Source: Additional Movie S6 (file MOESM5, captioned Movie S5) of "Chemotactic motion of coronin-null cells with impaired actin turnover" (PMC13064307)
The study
The authors place starved Dictyostelium discoideum cells lacking the actin-regulating protein coronin A near a micropipette releasing the chemoattractant cAMP, film them, and examine cell shape, filamentous actin and the role of myosin II.

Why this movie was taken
If it is Movie S6, the coronin-null cells were treated for 1 h with 200 µM (S)-3'-hydroxy-blebbistatin, a myosin II inhibitor; if not, they may be untreated. Panels, left to right: bright-field; GFP-LimEΔ (green, filamentous actin); calnexin-mCherry (red, endoplasmic reticulum); merge of the two. The white dot marks the pipette tip, which can be repositioned. Confocal imaging; fluorescence is probably an average projection of six planes. 99 frames, on average about 4.5 s apart, clock 0 to 444.92 s. Scale bar 10 µm.

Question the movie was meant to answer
How, if at all, do the cells' shape, movement and distribution of the two markers change in relation to the pipette position?

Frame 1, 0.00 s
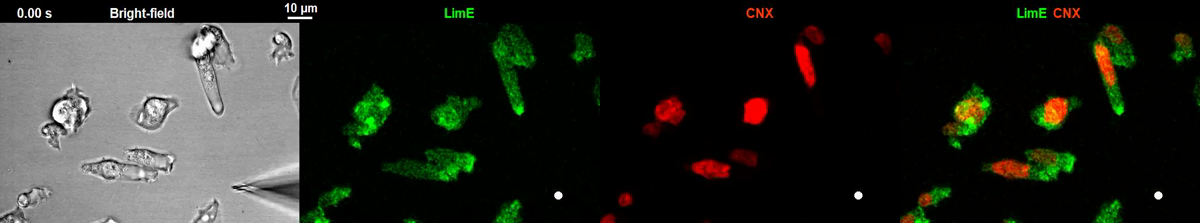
These are starved Dictyostelium cells, which normally detect cAMP through G-protein-coupled receptors. Signalling through Ras and other pathways then drives Arp2/3-dependent actin assembly on the side facing the source, while myosin II contracts the rear and suppresses lateral protrusions. In purified systems a mammalian coronin helps cofilin and AIP1 sever filaments (PMC4443854), so cells lacking coronin A might struggle to recycle a front; in Dictyostelium its direct role on actin is disputed, and null cells pulsed with cAMP are reported to chemotax normally (PMC7073074). The companion file captioned for the myosin II inhibitor shows the reflection-interference panels instead, so the two captions are probably exchanged and these cells most likely were inhibitor-treated. LimEΔ reports filamentous actin, and calnexin shows where the ER-filled cell body lies.

Some cells are already polarised. The slender cell concentrates F-actin at its pipette-directed tip, with its ER further back, and the neighbouring pair nearer the source also has its strongest LimEΔ at the pipette-facing end. The ER stops short of these zones, probably because dense actin excludes organelles. The central, more compact cell is not aligned: its strongest LimEΔ lies along the flank and end away from the pipette, a weaker lobe extends from the opposite side, and the ER fills the middle. Loss of coronin therefore does not abolish polarity, but one frame cannot show whether these fronts are advancing or were formed in response to this pipette position.

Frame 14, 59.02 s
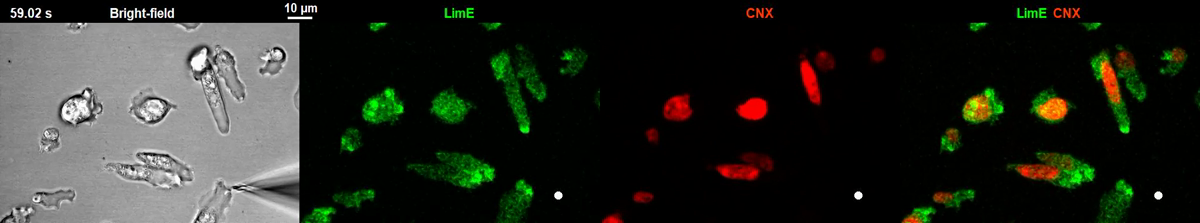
The aligned cells are now clearly chemotaxing: with the pipette stationary, their F-actin-rich ends advance as true leading fronts. In the adjoining pair, LimEΔ stays strongest at irregular, changing lobes facing the source, while the longer cell's ER and tapered rear follow, its rear moving roughly 9 µm in the minute. The slender cell also advances, tip and ER together by about 7-8 µm, and its neighbour elongates alongside it with its ER well back. A cell below reaches the pipette tip. Actin probably disassembles fast enough without coronin to supply new protrusions; rears can retract too, and if myosin II is inhibited here, they do so with weakened contraction.

The central cell has not reoriented. Its LimEΔ crescent facing away from the source weakens and shifts along the flank, while the opposite lobe shrinks to a wisp, suggesting a retracting tail. It rounds up with little net displacement. The rounded cell beside it now extends small F-actin-rich lobes mainly on its pipette-facing side, and its ER-filled body creeps 3-4 µm the same way, so it responds too, only more slowly.

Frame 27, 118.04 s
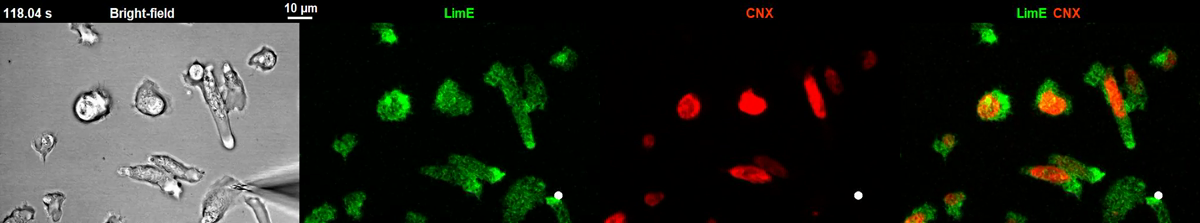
The cells nearest the source keep chemotaxing toward the stationary pipette, while those further off still differ in polarity. The slender cell's narrow, LimEΔ-rich tip advances about 6 µm with its ER close behind. The ER-free, LimEΔ-positive lobe beside its rear belongs to a separate rounded cell, distinct in bright-field, which is left behind as the slender cell moves on. The adjoining pair slows: front LimEΔ dims, a raised lobe forms in bright-field, then a compact F-actin patch reappears by 118 s. This suggests fronts are dismantled and rebuilt without coronin. The cell at the pipette spreads and curves toward the tip, and another arrives from below.

The central cell's wisp disappears, supporting a retracting tail, but its F-actin cap still faces away. A small opposite-flank bulge forms, and the ER deforms and shifts about 2.5 µm toward the cap, so the cell creeps slowly away from the source. Its rounded neighbour creeps roughly 5 µm toward the source, then withdraws most lobes and gathers LimEΔ in a crescent on its source-facing cortex. Cortical contraction is possible, but myosin II's contribution remains unresolved.

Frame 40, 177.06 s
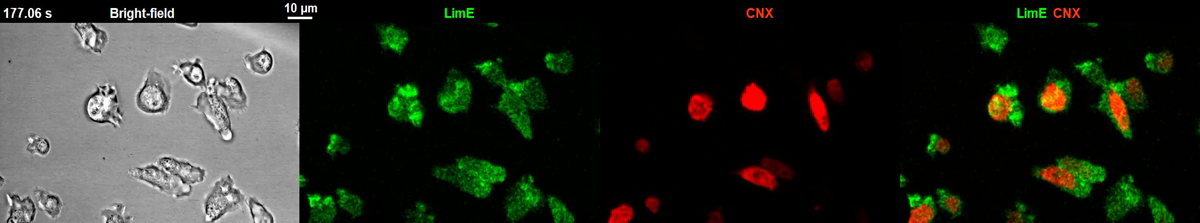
Polarity relaxes within tens of seconds of the pipette being withdrawn, probably because the cue that stabilised the fronts is lost. The tip retreats slightly, then leaves the field by about 136 s. The adjoining pair's compact LimEΔ patch spreads and dims by about 150-159 s. The slender cell's tip stops advancing at about 136-141 s, holds until about 154 s, then pulls back some 5 µm while side lobes form, and its ER comes to lie nearer the shortened end. Probably cAMP diffuses away or is degraded, front signalling decays, and actin disassembles without coronin. The pipette's out-of-focus shaft already shades a corner of the field at about 159-164 s, however, just as that tip starts to retract, so early exposure from a new direction cannot be excluded. The cells that met at the source also separate and become more compact.

The central cell's away-facing cap fades, and a LimEΔ patch appears on its flank. Its rounded neighbour instead keeps several F-actin lobes on the side of the former source, its ER continuing about 5 µm that way at an unchanged pace, so its polarity outlasts the nearby source. The rounded cell behind the slender one pulls away with LimEΔ at its far end. Myosin II's role remains unresolved.

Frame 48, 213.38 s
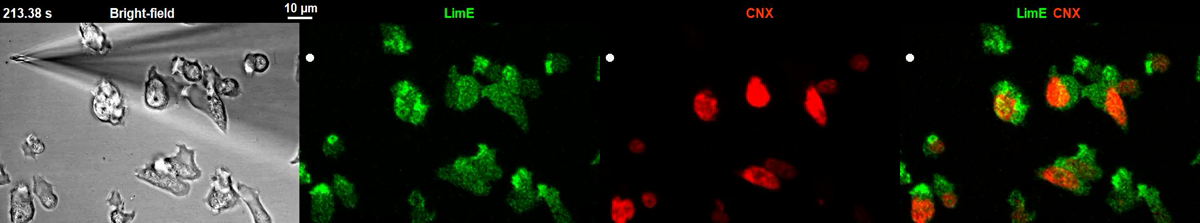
The returning cAMP source now exposes the cells to a new gradient, and several begin rebuilding fronts on the side facing it. The tip comes into view at about 195 s, on the side away from the slender cell's former front, but its out-of-focus shaft is already sweeping in by about 186 s, after a brief appearance at 159-164 s. The slender cell first loses the swollen end of its old front, which tapers into a tail-like point by 195 s. A broad, ER-free lamella grows from its flank, where small lobes had formed earlier, and is evident by about 182-190 s. It therefore precedes the visible tip and may have started spontaneously, but exposure from the approaching pipette is a plausible trigger. By 209 s its edge bears a ruffle facing the source, while the ER stays in the body.

The lower pair raises a LimEΔ-rich protrusion roughly sourceward from about 191 s, and cells below brighten at their nearer ends. The central cell instead spreads a thin lamella toward the slender cell, and its rounded neighbour loses most of its spiky lobes without a clear new front. Fronts can therefore probably relocate by new actin assembly rather than body turning, even without coronin; myosin II's role stays unresolved.

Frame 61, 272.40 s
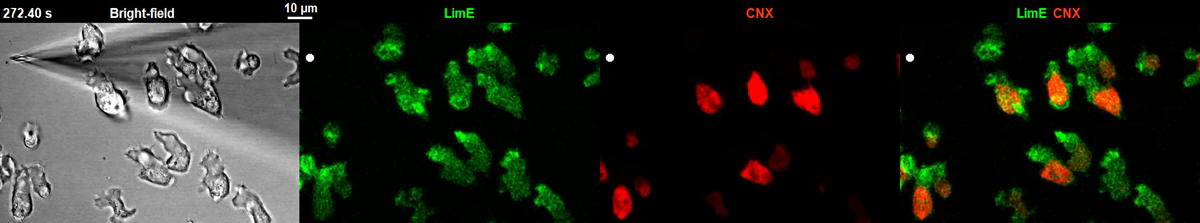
The cells are converting loosely spread protrusions into fronts that face the relocated, now stationary source, though unevenly and mostly with only a few micrometres of travel. The exception is the faintly calnexin-labelled cell beside the slender one, whose ER already moves roughly 10 µm sourceward. The lower pair gives the clearest remodelling: its overlapping cells draw apart into two separate sourceward lobes by about 245 s, and LimEΔ brightens at their ends as the ER lags behind. The slender cell narrows its flank lamella, and its ER changes from a spindle to a wedge and shifts 3-4 µm toward it; the old front now trails, supporting reversal by a new side front.

The central cell withdraws its misdirected lamella while a small ER-free lobe grows, but this points obliquely to the source. Its rounded neighbour extends lobes sourceward, while its away-facing LimEΔ region narrows into a tail, so actin there probably marks a retracting old front or rear cortex. Competition between protrusions can therefore be resolved without coronin, taking roughly a minute. Tapering rears do not by themselves establish myosin II activity.

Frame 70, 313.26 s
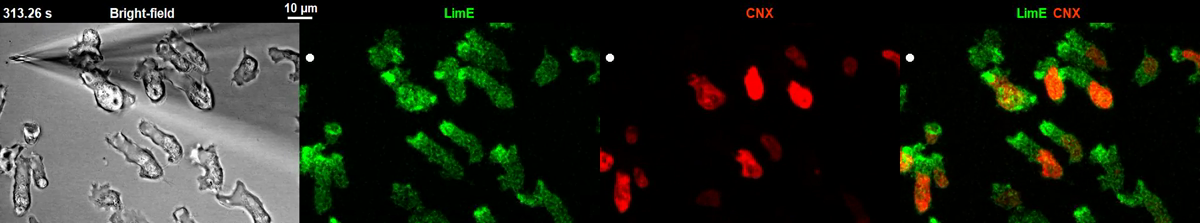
The relocated source now drives clear elongation and advance: the new fronts have become long, ER-free pseudopods that move ahead of the cell bodies. The slender cell extends its former side lamella about 6 µm until it touches the central cell at roughly 300-309 s; its ER follows by about 3 µm and rounds up in the rear, strengthening the case for reversal through a side front. Both cells of the lower pair straighten into parallel, LimEΔ-capped forms whose fronts advance about 7-8 µm, outpacing their ER. Front extension probably leads and the rear catches up later.

The central cell finally reorients: its oblique lobe broadens, then forms a LimEΔ-rich extension on its source-facing side by about 309 s. Its rounded neighbour extends sourceward, but its away-facing LimEΔ region re-expands around 290-300 s before tapering again, so it was not yet a simple retracting tail. Residual rear activity could reflect slow actin turnover without coronin or weak myosin II restraint; the movie cannot separate these.

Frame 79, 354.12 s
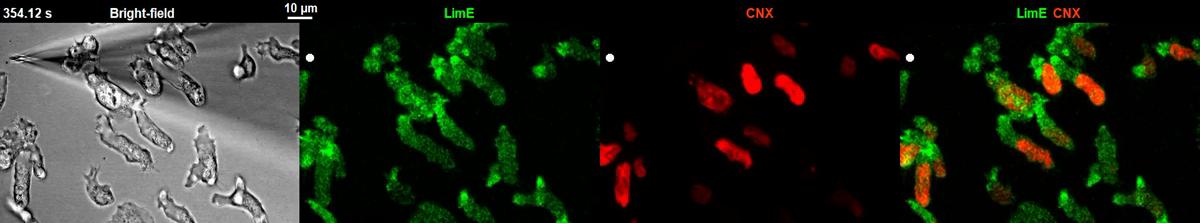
The rears are now catching up with the new fronts, so the cells turn extension into net travel toward the stationary source. In both cells of the lower pair, the ER moves 7-8 µm forward and its trailing edge about 6 µm. The slender cell's front stays against the central cell while its ER lengthens into the neck, its leading edge advancing about 6 µm, shortening the ER-free region. This supports front extension first and body translocation second. Rears can therefore follow without coronin, through contraction, membrane tension or adhesion release, but myosin II's share remains unresolved.

Contact now also shapes polarity. One lower cell's front narrows to a point and meets the rear of the rounded neighbour by about 336 s, then stays LimEΔ-rich and spreads there. Its partner's front bends toward the same place. Head-to-tail streaming by cAMP relay is possible, but coronin A is reported to be needed to initiate that relay (PMC7073074), so crowding as both cells approach the source is at least as likely. The neighbour's rear meanwhile extends new F-actin lobes toward the newcomer, and its ER slips back about 3 µm, away from the source: despite a sourceward front, its body has begun to move the wrong way.

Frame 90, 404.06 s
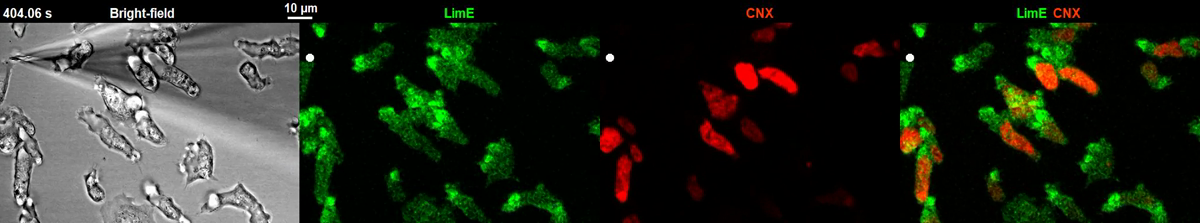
The cells now differ less in direction than in whether front and rear stay coupled, and contacts seem to decide much of that. The freer of the lower pair still translocates: its front swings away from the neighbour and back toward the source, and its ER follows by 9-10 µm, tapering into the neck. This weakens the case for streaming. Its partner stays against the neighbour's rear and advances only about 3 µm; its pointed front shortens into a dense LimEΔ patch by about 381 s, so actin is probably still assembling against an obstacle.

The slender cell's ER stretches forward about 5-6 µm until it abuts the central cell, whose scattered lobes consolidate into one bright sourceward cap while its body creeps perhaps 2 µm. The neighbour instead pulls its front back a few micrometres, and its ER retreats another 3 µm from the source, toward the cell pressing on its rear. Its rear lobes may be outcompeting its front, or adhesion to the newcomer may be pulling it. Below the slender cell, an isolated elongated cell spreads into a spiky, multipolar form after about 381 s. Front dominance is therefore achievable but unstable, consistent with coronin loss, weakened myosin II or a shallow gradient.

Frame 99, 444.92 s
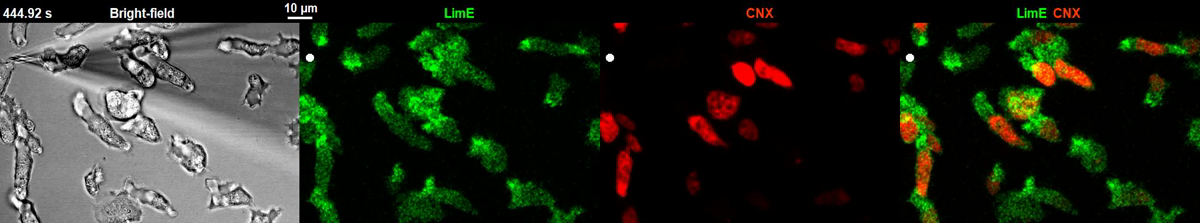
The gradient is still biasing the cells, but net progress now depends largely on whether each front is free or blocked. The freer of the lower pair moves as a unit: ER and its trailing edge advance about 6-7 µm toward the stationary source with the front keeping pace, so protrusion and retraction are coupled here. The isolated cell that had become spiky and multipolar recovers. It gathers LimEΔ into a sourceward cap by about 418 s, loses most of its spikes, and extends that cap as one lobe by 445 s.

The rounded neighbour instead withdraws its pointed front by about 427 s and becomes compact, its ER slipping a further 1-2 µm from the source and LimEΔ lobes persisting around its edge. Since about 313 s it has backed away by roughly 8 µm. The cell behind it, still blocked, shortens and sends a LimEΔ-rich lobe sideways, probably around the obstacle. The slender cell creeps about 3 µm against the central cell.

Coronin-null cells can therefore polarise, reorient and migrate, but unevenly. If these cells were inhibitor-treated, as is likely, full myosin II activity is not needed for any of this; without matched untreated cells or a check of the inhibition, its contribution cannot be measured.

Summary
Starved Dictyostelium cells normally sense cAMP through receptors that promote actin assembly toward the source while the rear contracts. Here, coronin-null cells near the pipette carried LimEΔ-rich, ER-poor fronts facing it at 0 s and advanced by 59-118 s, while the central cell stayed misaligned. The pipette left by about 136 s. The adjoining pair's F-actin patch then dispersed from about 150 s, and the slender cell's tip stalled and withdrew after about 154 s, probably because front signalling faded. The pipette's out-of-focus shaft flickered into view at 159-164 s and swept in from about 186 s; its tip reappeared on another side at about 195 s. The slender cell replaced its old front with a flank lamella, and the lower pair built sourceward lobes by 245-272 s. Long pseudopods followed by about 313 s, and ER-filled bodies were catching up by 354 s. By 445 s a free cell advanced as a unit, a blocked cell sent a lobe sideways, and the rounded neighbour had backed away. Actin is therefore probably recycled fast enough without coronin to rebuild fronts.

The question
The movie answers this largely. Most cells elongate and advance toward the pipette, concentrating LimEΔ in sourceward fronts while the calnexin-marked ER stays in the body and follows (0-118 s). After relocation, fronts re-form toward the new position (191-313 s) and bodies follow (from 313 s); between 213 and 445 s the ER of the freer lower cell came about 31 µm closer to the tip and those of its partner and the slender cell about 20 µm each. The response is uneven: the central cell reoriented only by about 309 s, and its rounded neighbour moved about 8 µm away from the source after 313 s. The slender cell's lamella preceded the visible tip but arose as the pipette was approaching, so its trigger is uncertain. The companion file captioned for the inhibitor holds the reflection-interference panels, so these cells were most likely inhibitor-treated. Coronin-null movies captioned without inhibitor mostly show smoother, rounder single fronts than the ragged lobes here, consistent with weaker cortical restraint, but markers and conditions differ, so neither coronin's nor myosin II's contribution can be measured.

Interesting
1. The slender cell reversed through a new side front, its old front tapering into a tail (182-313 s). Coronin-null cells may be able to switch polarity without turning. I am fairly confident of the sequence, but not that cAMP started it, because the pipette's approach overlaps its start. Imaging a cAMP dye with a Ras-activity reporter, in wild-type and mutant cells, would test this.

2. Pseudopods outran the ER by several micrometres, and the ER caught up over roughly the next 40 s (313-354 s). Dense actin may exclude ER, or rear retraction may limit body movement. The lag is clear; the cause is a guess. Tracking front, ER and rear with labelled myosin II, with and without confirmed inhibition, could separate these.

3. A lower cell's front stayed LimEΔ-rich against its neighbour's rear, and the neighbour then moved back toward it, away from the source, until the lower cell extended sideways at 445 s. This could be obstruction, adhesive pulling or cAMP relay; the partner's divergence, and a report that coronin A is needed to initiate relay (PMC7073074), weaken streaming. The reversal began at about the time of contact, but my confidence in the mechanism is low. Relay-deficient or adhesion-deficient cells, and inert obstacles, would discriminate.

